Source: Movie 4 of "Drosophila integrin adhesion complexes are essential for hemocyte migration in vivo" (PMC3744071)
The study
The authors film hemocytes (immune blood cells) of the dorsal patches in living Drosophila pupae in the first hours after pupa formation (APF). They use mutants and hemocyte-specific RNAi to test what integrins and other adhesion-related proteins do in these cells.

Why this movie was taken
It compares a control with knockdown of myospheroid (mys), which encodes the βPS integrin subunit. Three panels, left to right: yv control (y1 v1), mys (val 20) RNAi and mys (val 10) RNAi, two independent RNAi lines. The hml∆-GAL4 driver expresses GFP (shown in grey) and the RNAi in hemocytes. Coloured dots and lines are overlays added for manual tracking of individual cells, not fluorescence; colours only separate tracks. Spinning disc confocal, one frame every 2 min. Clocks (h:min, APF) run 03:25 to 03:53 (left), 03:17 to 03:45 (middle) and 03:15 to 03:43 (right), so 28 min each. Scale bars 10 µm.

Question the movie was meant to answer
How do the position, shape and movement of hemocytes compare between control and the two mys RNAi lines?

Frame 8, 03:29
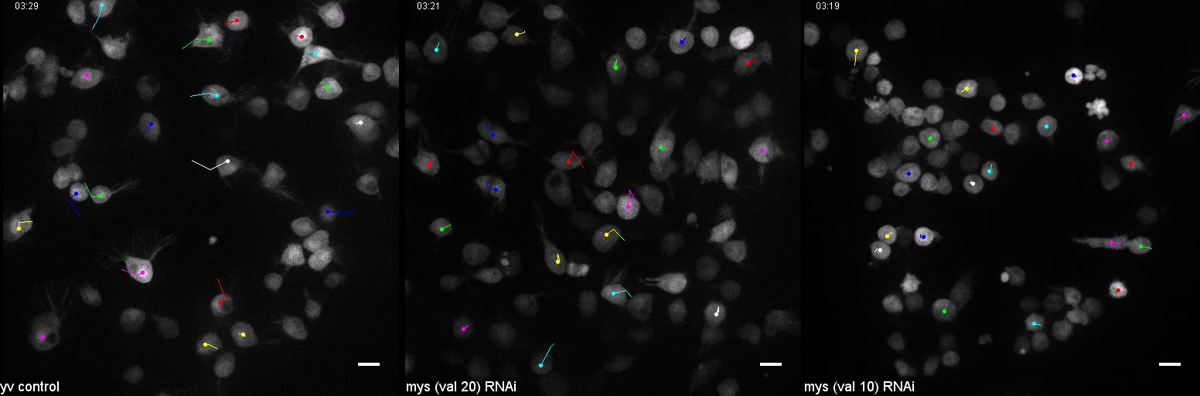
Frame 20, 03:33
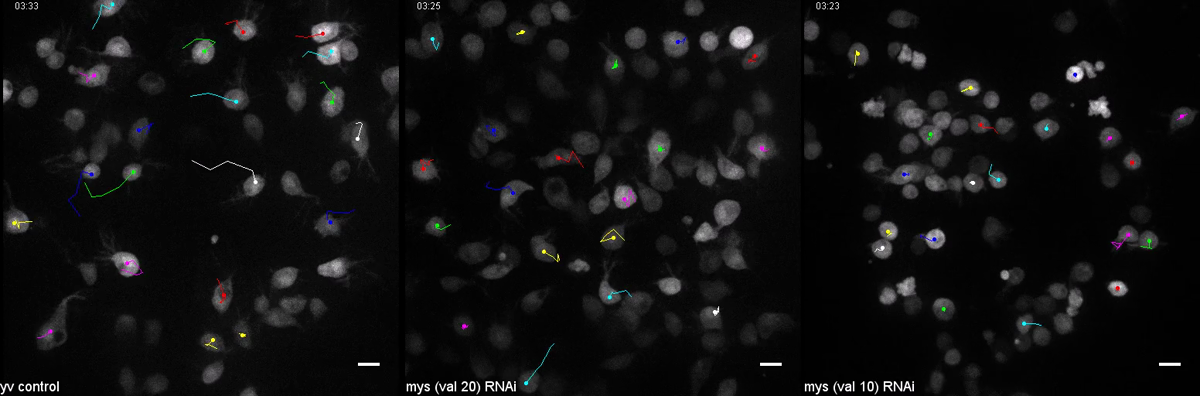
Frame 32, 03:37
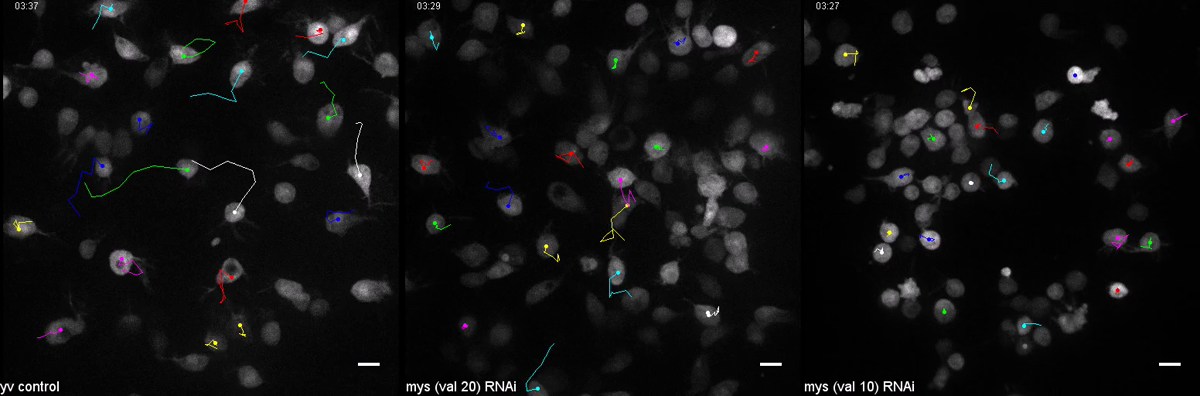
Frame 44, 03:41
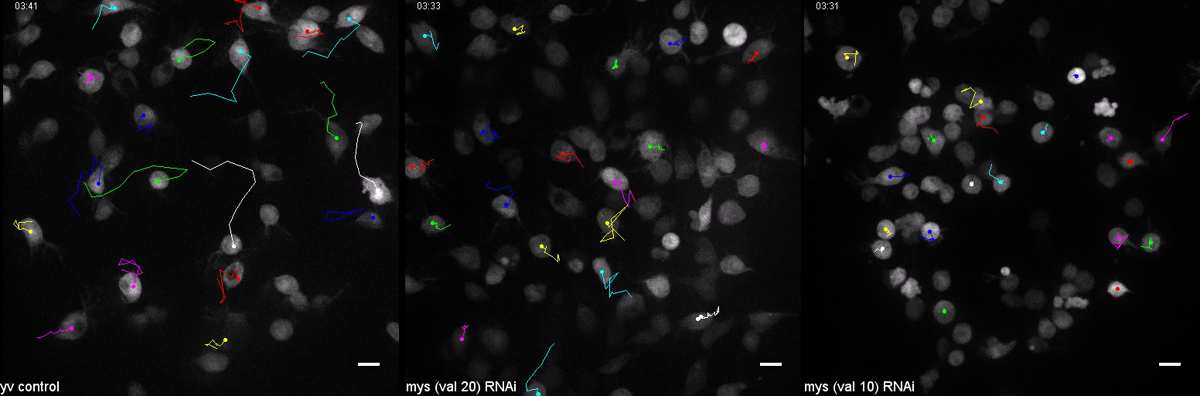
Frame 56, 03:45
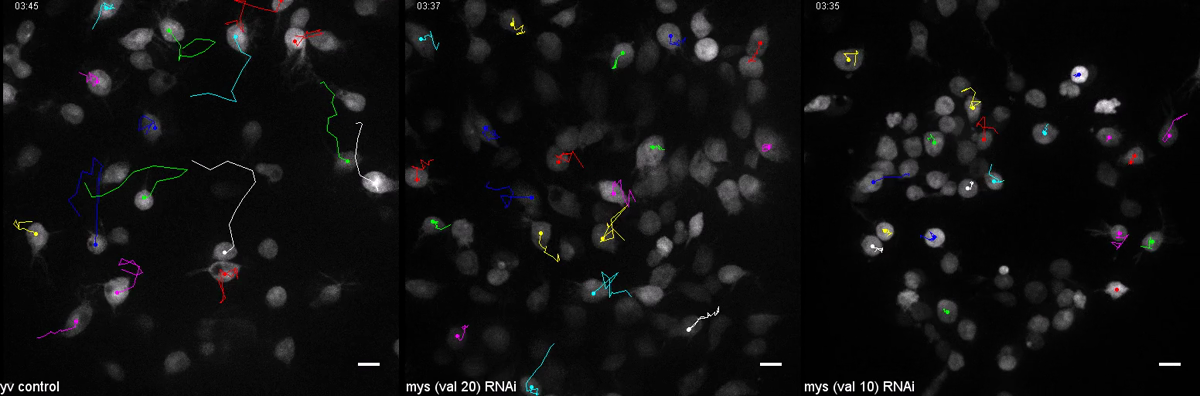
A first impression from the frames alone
A control hemocyte turns onto the bearing of a small GFP-positive body, the body is drawn toward it, then can no longer be seen. Seen: the small body barely moves from frame 1 to about frame 32. The hemocyte first travels along another course, then turns sharply near a neighbour around frames 14-20, and its new path points almost straight at the body. Its fine processes lead that way at frames 20-32. At frame 39 the body is elongated and has shifted a few micrometres toward the cell, so the last gap closes from both sides. By frame 44 it is not separable from the cell. The earlier note mentions only contact and disappearance; the aligned turn and the body's own shift are new. Known: hemocytes clear debris and can follow cues from corpses or damage. Inference: the long, persistent run may be a directed pursuit with process-mediated retrieval, so part of control displacement could come from target seeking rather than baseline crawling. A contact-repulsion turn that happened to aim at the body is the main alternative.

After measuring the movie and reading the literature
One hemocyte heads for and probably captures debris
In a live fly pupa, one control immune cell turned near a neighbour and crawled about 20 µm almost straight at a small still bright body, which then jumped toward the cell and was no longer visible; this looks like debris capture, but other cells nearby showed no attraction to the body.

Hemocytes crawl over the dorsal patch of the early pupa and are expected to clear debris. The question is whether one control cell hunted a small GFP-positive body. This is one cell, one body, one event.

What speaks against hunting comes first. If the body attracted hemocytes, others nearby should also move toward it. They do not: only 10 of 29 steps by 10 other cells point that way, slightly fewer than at random points, and with the traveller included alignment is zero. A cue sensed by only one cell is not excluded. Uptake cannot be tested here, since the movie is a maximum projection and has no phagosome marker.

The event itself is real. Time points are 2 min apart, each repeated. A body about 3.3 µm wide hardly moves apart from an early step that is mostly drift. It then jumps about 5.8 µm in one interval toward the approaching hemocyte, stretches and abuts its front edge, while the field does not shift. By the next time point it cannot be separated. A sharper copy of the same recording agrees.

The approach is also real. The cell first heads 57-86° off the body, meets a neighbour at 03:31, turns, and takes three steps aimed within about 5° from 32 µm away. Random targets match this in under 1% of placements, or 3-6% at 10°; with all cells counted, a random point is hit by such a run in 1-5%. The event was chosen after viewing, so these numbers are suggestive only. A turn away from a neighbour into free space predicts the same path.

Capture is the better-supported half, because focus loss does not easily produce a directed jump and stretch. But the cell's GFP did not rise, no process-to-body link is resolved, and the hemocyte itself is lost at 03:47.

In Movie 8, another control pupa, a body still for about an hour is overlapped and left by one cell, then gone within one interval as a second closes in, without a visible pull. In rhea and mys val 10 panels bodies touch cells for long without visible uptake. These are too few to compare genotypes.

The paper, read in full with all figures, reports no debris or uptake. Embryonic macrophages are known to migrate toward debris and draw it in. I judge this a new case of a known kind: probable capture, steering unproven. Fast z-stacks with a phagosome marker over many bodies would decide.

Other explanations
1. Contact-repulsion turn into open space that happened to aim at the body, then opportunistic capture: about 50%; overlaps with the capture reading. For: turn coincides with neighbour approach; no attraction in the other cells; 32-37% of points starting 8-12 µm or more from cells are touched by frame 44. Against: the close aim; only 4% of points still free at 03:37 are touched by 03:41 (post hoc).
2. Body only covered by the cell or lost from focus: about 18%. For: the movie is a maximum projection; the traveller itself disappears at 03:47; cell GFP falls from 37,512 to 33,735 units where uptake would add some (insensitive; marker hides part of the cell). Against: directed jump and stretch.
3. Flow, or the second (red-track) hemocyte that also came up from below, moved it: about 8%. Against: it moved away from that cell and the field did not shift.
4. Splice, drift or display artefact: under 3%; the sharper copy agrees but is the same recording.

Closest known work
PMC7262594 (opened, passages): wild-type Drosophila embryonic macrophages generally migrate toward and engulf debris with lamellipods and occasionally stay put and draw debris in with filopods. Same: a wild-type fly macrophage approaching and apparently drawing in debris. Differs: embryo, labelled debris, 15-30 s frames. Left as new: only one example in an unwounded 3-4 h APF pupal dorsal patch, after a turn near a neighbour.
Search results only, not opened: PMC7612538, PMC10952863, PMC3863427, PMC6101747, PMC3252279.

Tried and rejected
Population attraction test: negative. GFP gain in the cell: fell, not rose; insensitive. First traveller centroids failed or were contaminated by the white overlay; a check replaces them. A check's frame-38 body value included cell pixels; a check replaces it. The automatic body detector found this body but also scale bars and incomplete tracks, so no capture rate is given. In Movie 8 a bright spot in another cell after the loss may predate it and is not used. Capture in mys RNAi cannot be compared: I found no isolated body there being approached by a cell.

